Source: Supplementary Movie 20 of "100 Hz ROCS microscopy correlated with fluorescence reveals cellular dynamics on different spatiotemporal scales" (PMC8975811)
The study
The authors develop rotating coherent scattering (ROCS) microscopy, a label-free laser-scattering method with about 160 nm resolution and 10 ms per image, and apply it to several living cell systems.

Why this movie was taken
It belongs to the part on cardiac cells. It shows a cultured cardiac fibroblast (the paper's fibroblasts are primary human atrial cells) with many long thin protrusions, which the authors call tunneling nanotubes (TNTs). No drug treatment is stated; whether cardiomyocytes shared the dish is not stated. Left: TIR-ROCS image, which shows mainly structures near the coverslip; false colour from black to white gives scattered light intensity, not a fluorescent marker. Right: difference between subsequent ROCS images in grey; mid-grey means no change, and bright or dark means the signal rose or fell (by the paper's definition, current minus previous image). 100 frames, 10 ms apart, clock 0.00 to 0.99 s. Scale bar 2 µm.

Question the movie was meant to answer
Do the nanotubes and the rest of the cell change on timescales of 10 ms to 1 s, and if so, where and how?

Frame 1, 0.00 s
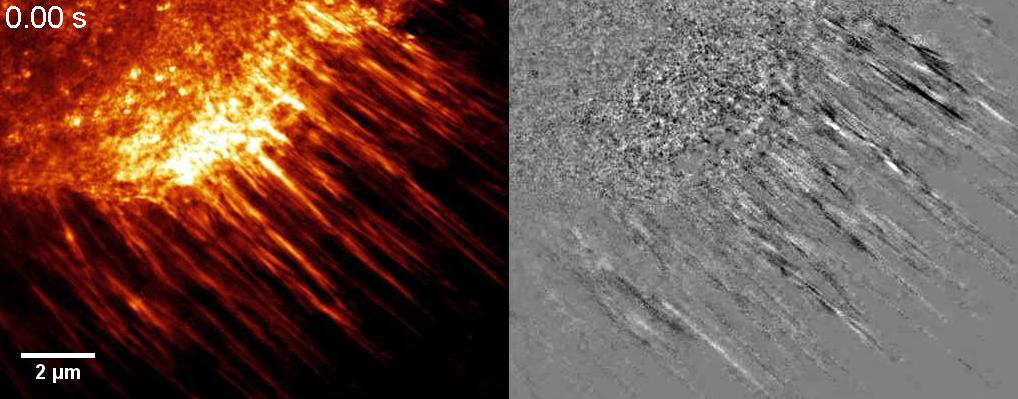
A cardiac fibroblast is gripping the coverslip with its margin and sending out dozens of thin, nearly parallel protrusions across several micrometres of bare glass. Fibroblasts build and remodel the heart's collagen matrix and can couple to neighbouring cells. The authors call these protrusions tunneling nanotubes: membrane tubes, generally actin-supported, that in other cells link cytoplasms and carry vesicles or organelles. No partner cell is visible here, so shape alone cannot exclude filopodia or retraction fibres, left attached when a cell edge pulls back.

Nothing is labelled; membrane, cortical actin, adhesions and organelles all scatter light. The strongest scattering comes from the margin where many protrusions root, probably because membrane and cytoskeleton are dense and close to the glass. Compact bright spots farther inside may be vesicles or other organelles.

The experiment asks how this architecture moves within one second. It is already restless over 10 ms: the cell body shows fine-grained change, probably thermal jostling of cortex and organelles plus some photon noise, while the protrusions change in elongated streaks. Each difference shows the step to the following image, so a change dated 0.00 s happens between 0.00 and 0.01 s. Adjacent gains and losses along single protrusions fit slight sideways or vertical bending, though moving cargo is possible. The bare glass is too dark to report flicker, but neighbouring shafts change with opposite signs, which a change in illumination would not produce.

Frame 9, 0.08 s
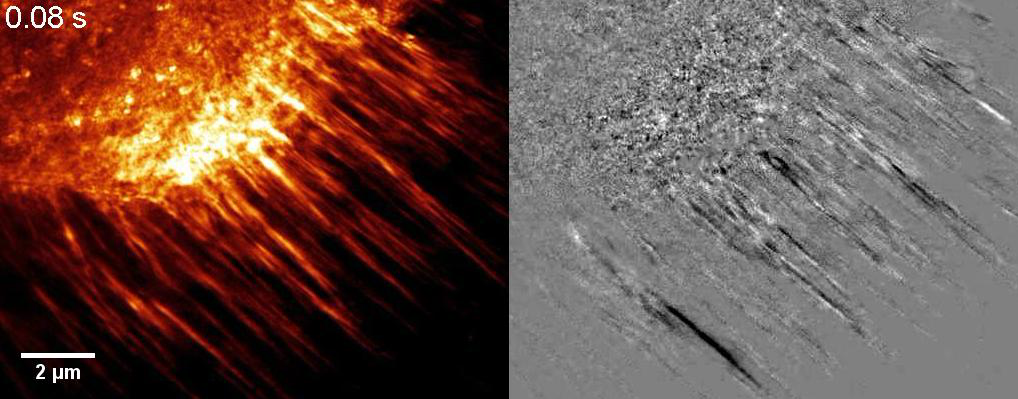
The protrusions are fluctuating in place while the cell's overall architecture holds. Over 80 ms their roots, their courses and the bright spots inside the cell stay put, yet individual shafts gain and lose scattering from one 10 ms step to the next. The clearest case is one protrusion on the flank away from the dense margin: a stretch roughly 3 µm long brightens at 0.07 s and darkens at 0.08 s.

That reversal argues against growth or retraction. Motor-driven cargo typically moves at about 1 µm/s, only some 10 nm per image, so it could not change micrometres of shaft at once. More likely, thermal forces bend a slender tube held at its root and probably at other contacts. Because the change is mostly of one sign along the shaft, a shift in height above the glass fits better than a sideways swing, though interference with neighbours could contribute. Other protrusions brighten and dim out of step, which argues against stage drift or one contraction pulling them all.

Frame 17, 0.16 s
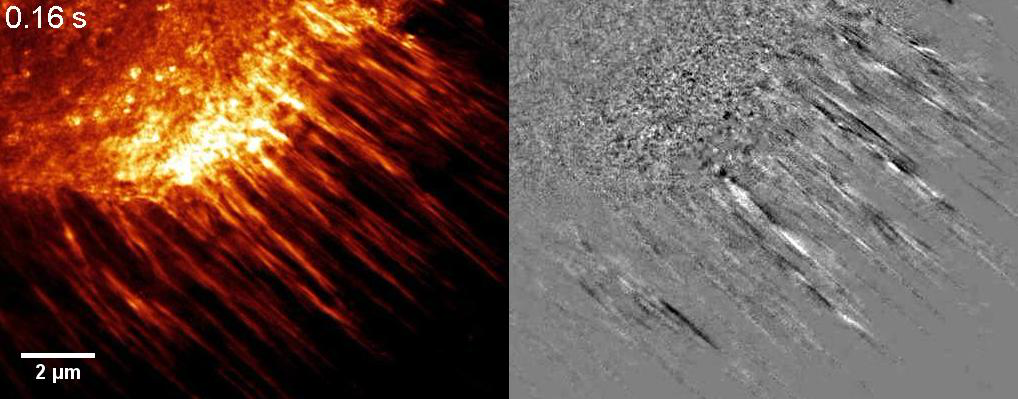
The protrusions keep fluctuating about fixed positions, with no net growth, retraction or rearrangement of the margin over these 80 ms. The flank protrusion keeps reversing: it partly recovers scattering at 0.09 s, brightens strongly at 0.12 s, then dims at 0.15 and 0.16 s. This irregular alternation fits thermal bending better than a regular active beat, though active cortical forces may add to it.

A protrusion nearer the dense margin brightens over several micrometres at 0.13 s, partly dims at 0.15 s and brightens again at 0.16 s. On another, the shaft gains scattering nearer the cell while an adjacent stretch about 1 µm long loses it farther out at 0.15 s; the pattern partly reverses 10 ms later. Neighbouring segments can therefore change oppositely, perhaps because contacts with the glass or other shafts split a tube into separately bending spans. Sliding material is an alternative, but the quick reversal argues against steady transport. The cell body shows only its earlier fine-grained change.

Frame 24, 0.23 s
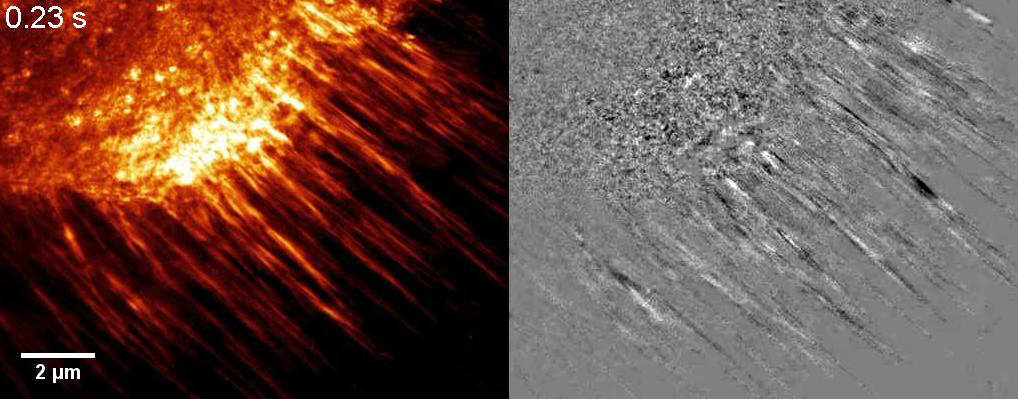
The protrusions are still bending about fixed courses, and one now shows sideways motion more directly. At 0.17 s, on a long protrusion beyond the dense margin, gains and losses of scattering lie side by side for several micrometres. That is what a shaft shifting across its own axis by a fraction of its width would give, so height changes are probably only part of the motion, although two neighbouring tubes brightening and dimming oppositely could look similar.

Farther out along this bundle, a stretch of about 1.5 µm brightens at 0.22 s and part of it darkens at 0.23 s. Near the margin, a short segment close to a root dims at 0.22 s and partly recovers 10 ms later, so motion reaches almost to the anchorage. These local, unsynchronised reversals still favour thermal bending of tethered tubes over directed cargo. The flank protrusion brightens again at 0.18 s, and neither the margin nor the protrusions advance or withdraw.

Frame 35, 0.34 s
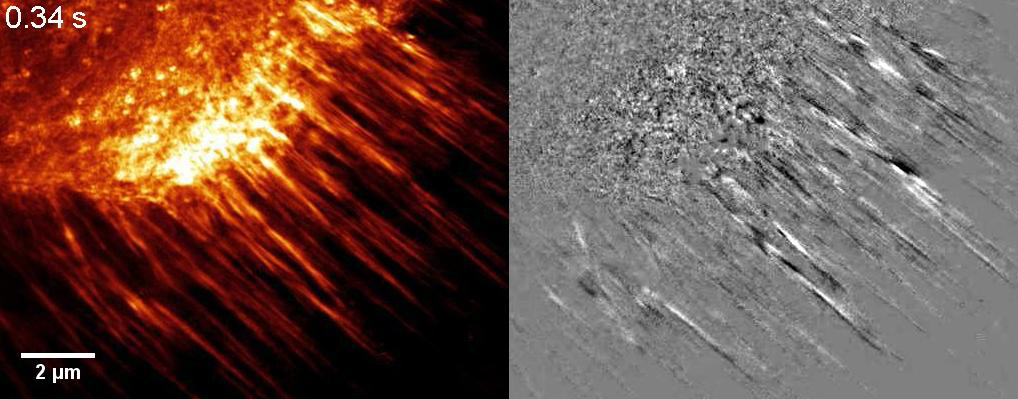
One long protrusion beyond the dense margin has a persistent weak point for motion. A stretch of about 1 µm, some 3 µm from its root, loses scattering at 0.25 s, gains it at both 0.26 and 0.27 s, loses it again at 0.28 s, recovers at 0.30 s and dims at 0.32 and 0.34 s. The site barely moves, so cargo travelling along the tube is unlikely. It may be a loosely held span between contacts, or a place where neighbouring tubes come close enough for small movements to alter their interference. At 0.25 and 0.34 s the stretch beyond it brightens while it dims, supporting separately moving spans.

Rapid sign changes need not mean a beat: if thermal motion loses memory within about 10 ms, successive differences tend to reverse, and the paired gains break a strict alternation. The flank protrusion behaves differently: dim since about 0.20 s, it brightens along some 3 µm at 0.31 s and stays bright, so it keeps a displacement much longer. Another protrusion brightens along roughly 3 µm from near its root at 0.28 s, while paired gains and losses at 0.34 s again suggest sideways bending. The margin and the protrusions' courses hold.

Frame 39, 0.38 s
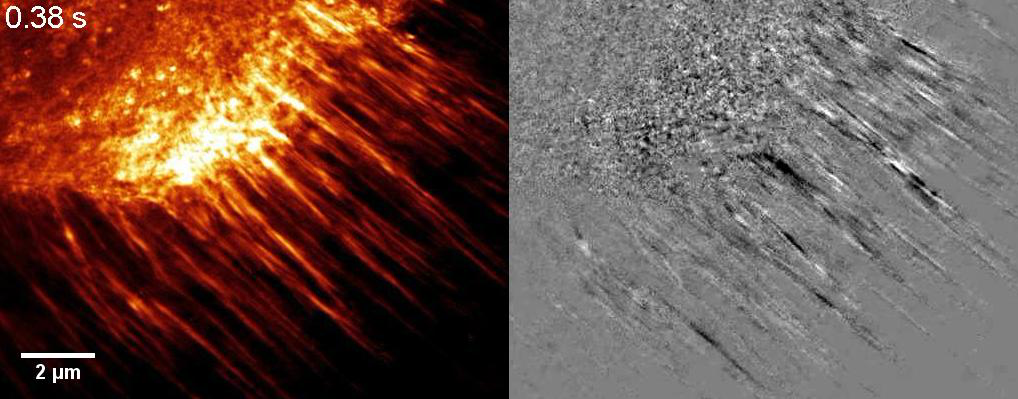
The protrusions are still fluctuating in place, and two neighbouring spans on the long protrusion with the persistent weak point now mostly change oppositely. The weak point loses scattering at 0.34 s while a stretch about 1 µm farther out gains it. The signs swap at 0.35 s, the opposition fades at 0.36 s, then a partial return at 0.37 s swaps again at 0.38 s. Read alone, the first step could pass for something travelling outward at about 100 µm/s, far faster than motor transport, but alternation at fixed sites fits a tube bending about a contact or node between them. Shifting interference along a tilted shaft could look similar.

Closer to the dense margin, a protrusion's base brightens over about 1 µm at 0.37 s, then dims over a slightly longer stretch reaching the margin at 0.38 s. The root is therefore not rigid on this scale, though this single reversal cannot separate thermal bending from an active cortical movement. The margin itself neither advances nor retracts.

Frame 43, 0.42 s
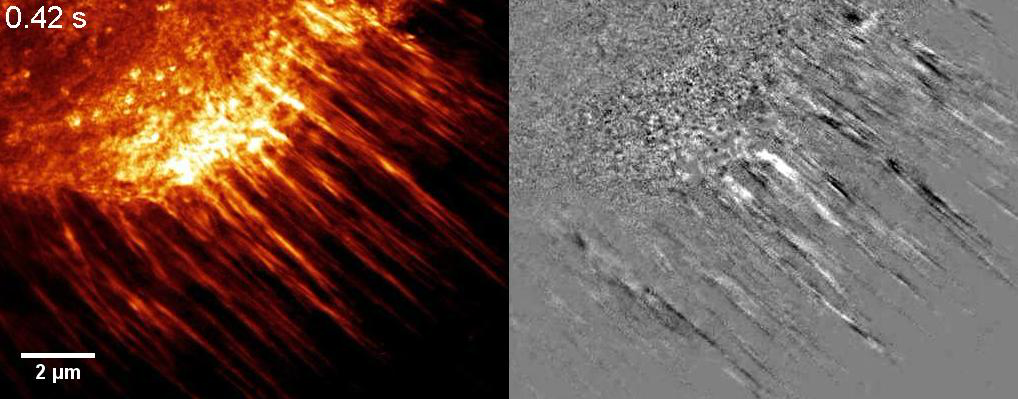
The protrusions keep fluctuating in place, but their motion now shows finer structure along one tube and some sharing between neighbours. On the protrusion with the persistent weak point, three successive stretches read loss, gain, loss at 0.40 s and the reverse at 0.41 s, before mostly dimming at 0.42 s. Such alternation over roughly a micrometre fits several short spans bending between contacts, or a higher-order bend of one tube. A slight tilt that shifts interference along the shaft could also flip all three at once.

The root that dimmed at 0.38 s partly recovers at 0.39 s and brightens strongly at 0.42 s, with gains reaching about 3 µm outward. Nearby shafts brighten with it, while the weak-point protrusion and the flank protrusion dim. Independent bending is therefore not the whole story: this local group may share a moving patch of margin, touch, or be coupled through fluid. One coincidence cannot establish an active cortical pull, and the margin itself holds its position.

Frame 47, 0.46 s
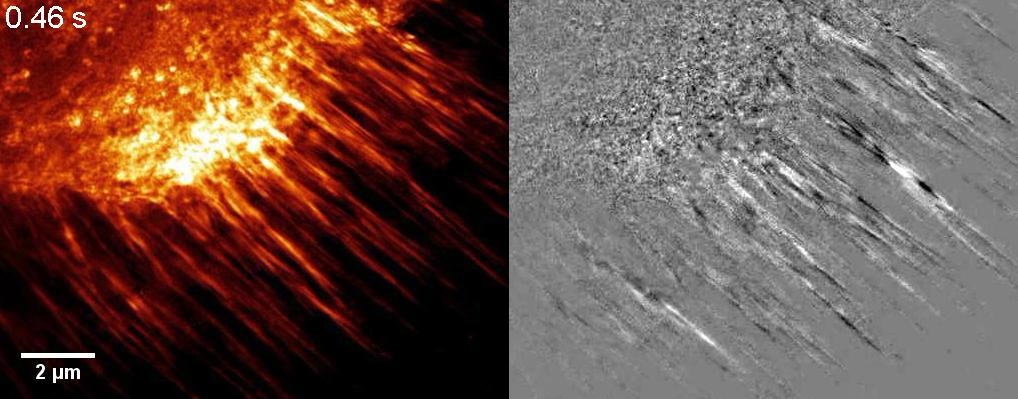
The protrusions keep bending in place, and some displacements now persist across more than one 10 ms step. The root that brightened at 0.42 s gains again at 0.43 s, slightly farther out, then loses scattering over roughly 2.5 µm at 0.44 s. The flank protrusion dims at both 0.42 and 0.43 s and recovers along a similar length only at 0.46 s. The two losses end a spell of about 100 ms in which it had scattered more strongly, with only a brief dip near 0.36 s, whereas the weak point keeps almost no memory from one image to the next. Memory therefore varies between spans: in a viscous medium, longer or looser stretches should relax more slowly than short ones, though a contact that holds and then releases could also produce such spells.

As the root dims at 0.44 s, a neighbouring shaft brightens, so the sharing seen at 0.42 s was brief. That weakens a sustained local cortical pull, though a momentary one or transient contact remains possible. The weak-point protrusion again reads loss then gain outward at 0.45 s and reverses at 0.46 s, with a further loss nearer the cell, supporting several coupled spans over transported cargo. Margin and shaft courses still hold.

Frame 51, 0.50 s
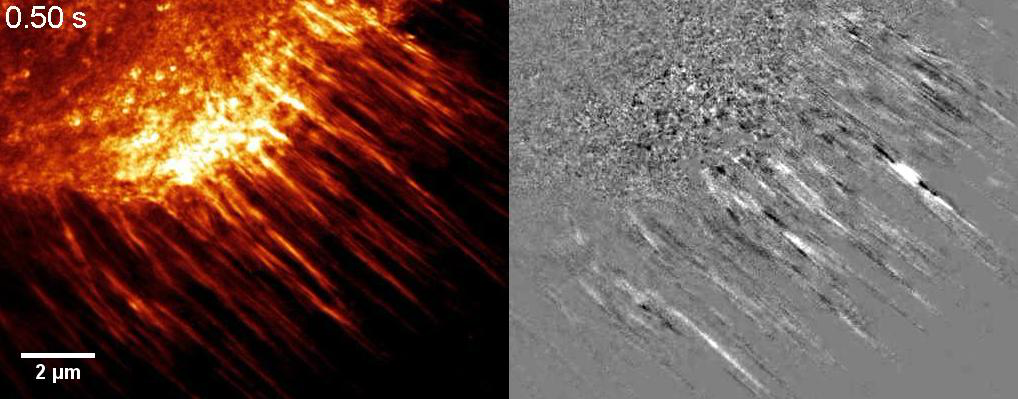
The protrusions are still bending about fixed courses, and the weak point on the long protrusion shows that its motion comes in irregular bouts. After the gain at 0.46 s it stays comparatively quiet for two steps, then loses scattering at 0.49 s and regains it strongly at 0.50 s, with the stretch just beyond changing oppositely both times. Recurrence at one site without a steady rhythm favours thermal bending near a contact over a regular beat or passing cargo.

Near the dense margin, a compact patch at a root brightens at 0.47 s and darkens in place 10 ms later. A vesicle entering the tube should have moved outward, so a brief local height or interference change is likelier. Several neighbouring shafts dim at 0.48 s and brighten at 0.50 s, so weak coupling through the cortex, contacts or fluid remains possible. The flank protrusion also dims and recovers between 0.49 and 0.50 s, while the margin holds.

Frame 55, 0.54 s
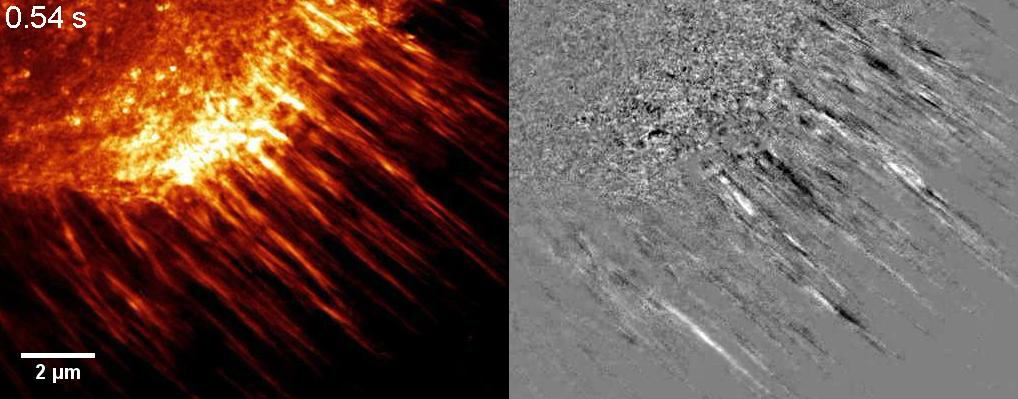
The protrusions keep bending in place, while the margin where some of them root makes one of its larger fluctuations so far; briefer coarse patches had appeared there at 0.07 and 0.24 s. At 0.51 s several compact patches, each roughly 0.3 µm across, gain scattering within the cell edge, and losses appear in much the same area at 0.52 s. These are coarser than the cell body's usual fine-grained change, so they probably reflect a brief shift of cortex, membrane or small organelles relative to the glass. The quick reversal argues against exocytosis or a lasting contraction.

Next to this area, a protrusion brightens from its curved root outward at 0.52 s, then loses scattering over about 2 µm at 0.53 s and again near its base at 0.54 s. Neighbouring roots also dim at 0.53 s, but one regains scattering at 0.54 s, so any coupling through the margin is short-lived. The weak point dims at 0.51 s and recovers by 0.54 s; the flank protrusion does likewise. Neither margin nor shafts advance or withdraw.

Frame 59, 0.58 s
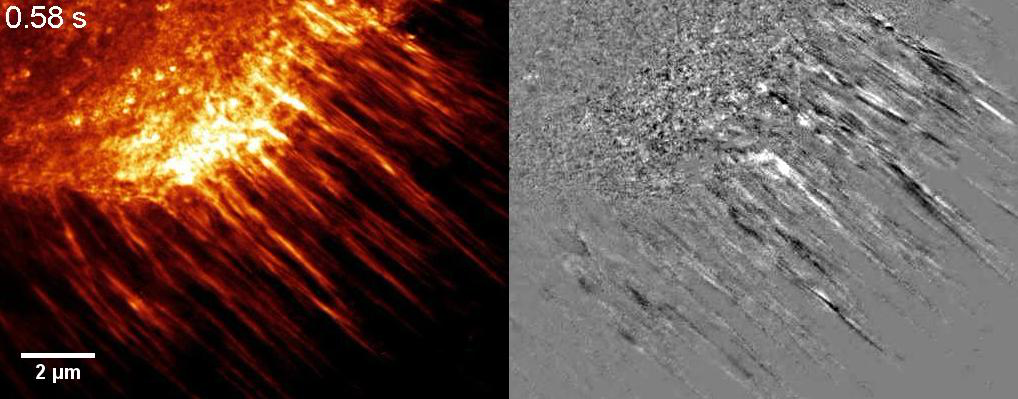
The protrusions keep bending about fixed courses, and the weak-point tube switches between bending patterns within 10 ms. It loses scattering over roughly 2 µm at 0.55 s, then splits into gain, loss and gain outward at 0.56 s. At 0.57 s the middle stretch, which had just lost signal, gains strongly as part of a span about 2 µm long, with narrow losses beside it, and much of this dims at 0.58 s. Long and short bends probably superimpose on one flexible tube, with sideways motion contributing; interference along a tilting shaft remains possible.

The curved root that dimmed at 0.54 s brightens strongly at 0.58 s, together with about 3 µm of its shaft, while compact patches at the nearby margin also gain. Nearby shafts show mixed signs, so the cortex may be moving locally, but a shared pull on the whole group is unlikely. The flank protrusion gains again at 0.56 s and dims at 0.57 s. No protrusion visibly grows or withdraws.

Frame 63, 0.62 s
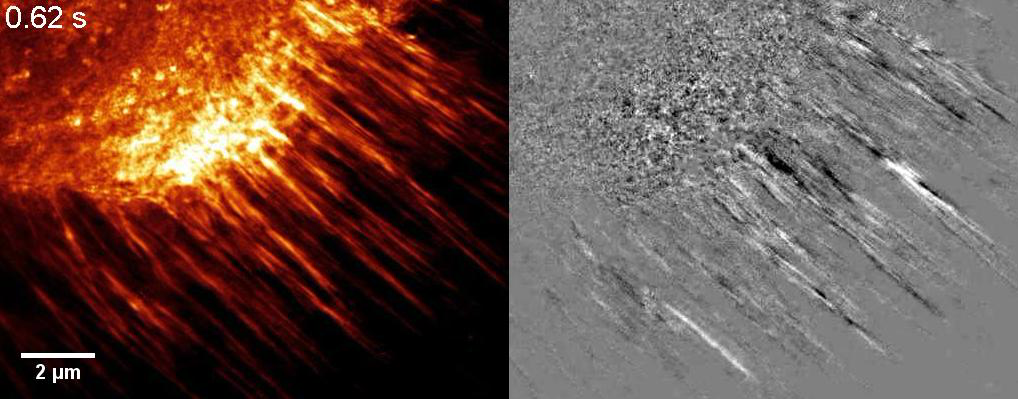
The protrusions keep bending about fixed courses, and neighbouring spans now show different memories. The curved root that brightened at 0.58 s dims at 0.59 s, regains a little, then loses scattering at both 0.61 and 0.62 s, most strongly in the last step. Just outward, a stretch of roughly 1 µm on an adjacent shaft gains at 0.59 s and reverses at every step to 0.62 s. Such alternation can look like a 50 Hz beat, but a thin tube in liquid should be overdamped, so thermal motion forgotten within about 10 ms is likelier; still faster movement would be undersampled.

The weak point loses scattering at 0.60 s and regains it strongly over about 2 µm at 0.62 s, while the stretch nearer the cell dims, again fitting coupled spans about a contact. The flank protrusion brightens along some 3 µm in that same step, too far away for a shared cause to be assumed. The margin holds.

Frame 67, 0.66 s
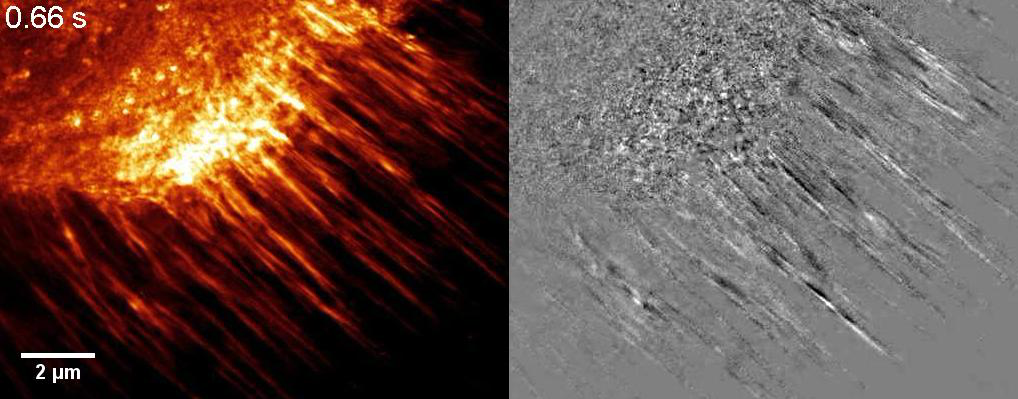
The protrusions are still bending about fixed courses, and the motion reaches far along them. On one shaft rooted in the dense margin, the outermost visible 2 to 3 µm mostly loses scattering at 0.62 s. At 0.66 s it shows a side-by-side loss and gain with more gain farther out, so it probably swings sideways as well as changing height. Its visible end does not advance, so the outward gain is not evidence of growth.

A compact bright spot, on a shaft running close beside the inner end of the flank protrusion, gains at 0.63 s, dims at 0.64 s and gains again at 0.66 s without moving. It could be a stationary organelle, a local swelling or a crossing of two tubes; even motor-driven cargo would move only about 40 nm in this time, so transport cannot be excluded here.

The curved root partly regains scattering at 0.65 s and dims just outward at 0.66 s. It does not return to its earlier level: over these images it scatters nearly a fifth less than just before its losses at 0.61 and 0.62 s, a more lasting change than the flicker around it. The weak point dims, most clearly at 0.64 s, then partly recovers. The margin holds, still favouring thermal bending over directed remodelling for the fast motion.

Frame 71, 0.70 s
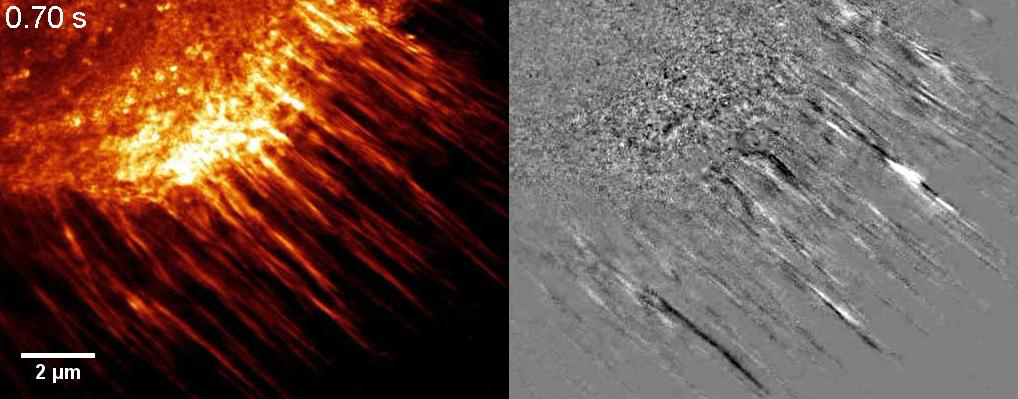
The protrusions are still bending in place, and this is one of the weak-point tube's strongest bouts. The weak point loses scattering at 0.67 s, gains at 0.68, loses at 0.69 and gains strongly at 0.70 s, all within the same roughly 1 µm stretch. At 0.68 and 0.70 s the span nearer the cell dims as it brightens, again suggesting a tube pivoting about a contact. Four alternations are still too few to prove a beat. A neighbouring tube shows a similar opposed pair of spans at 0.67 s that reverses at 0.68 s, so this behaviour is not unique to one tube.

The curved root dims at 0.67 s, then brightens with about 4 µm of shaft at 0.68 s, in step with the weak point. By 0.70 s they have opposite signs, which argues against a sustained shared pull. The flank protrusion brightens along some 3.5 µm at 0.69 s and dims along the same length at 0.70 s, so nearly its whole visible shaft moves as one. The change begins beside the stationary bright spot on the adjacent shaft; the two may touch or cross there, but nothing yet shows that they do. The margin holds.

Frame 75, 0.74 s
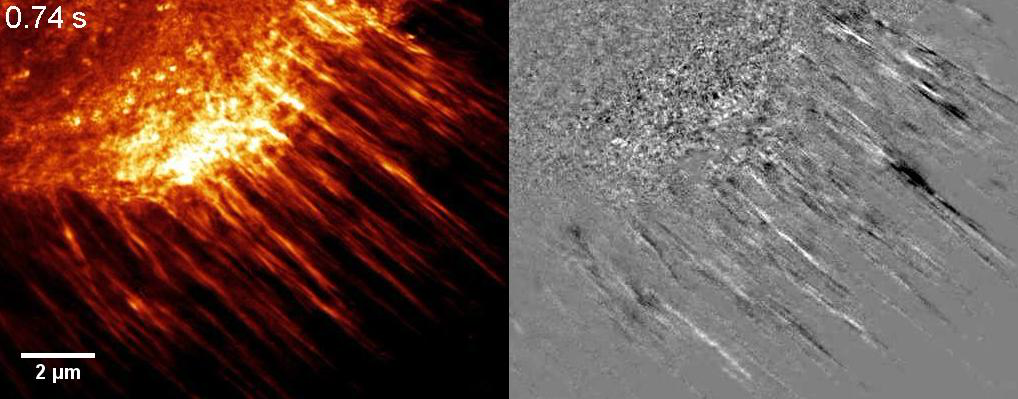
The weak-point tube makes its largest excursion so far, then relaxes over more than one step. In the scattering image the weak point is bright at 0.71 s, dim at 0.72 s, brightest at 0.73 s and only partly dimmed at 0.74 s, matching differences that run gain, loss, gain, loss, loss from 0.70 s.

The final two losses break the alternation, favouring irregular thermal bending over a 50 Hz beat. The span nearer the cell weakly gains as the weak point loses, again suggesting a pivot at a contact, while the stretch just outward mostly changes with it. The flank protrusion gains in two successive differences (0.71 and 0.72 s), loses at 0.73 s and gains at 0.74 s, out of step with the weak point, so a shared pull is unlikely. Margin and shaft courses hold.

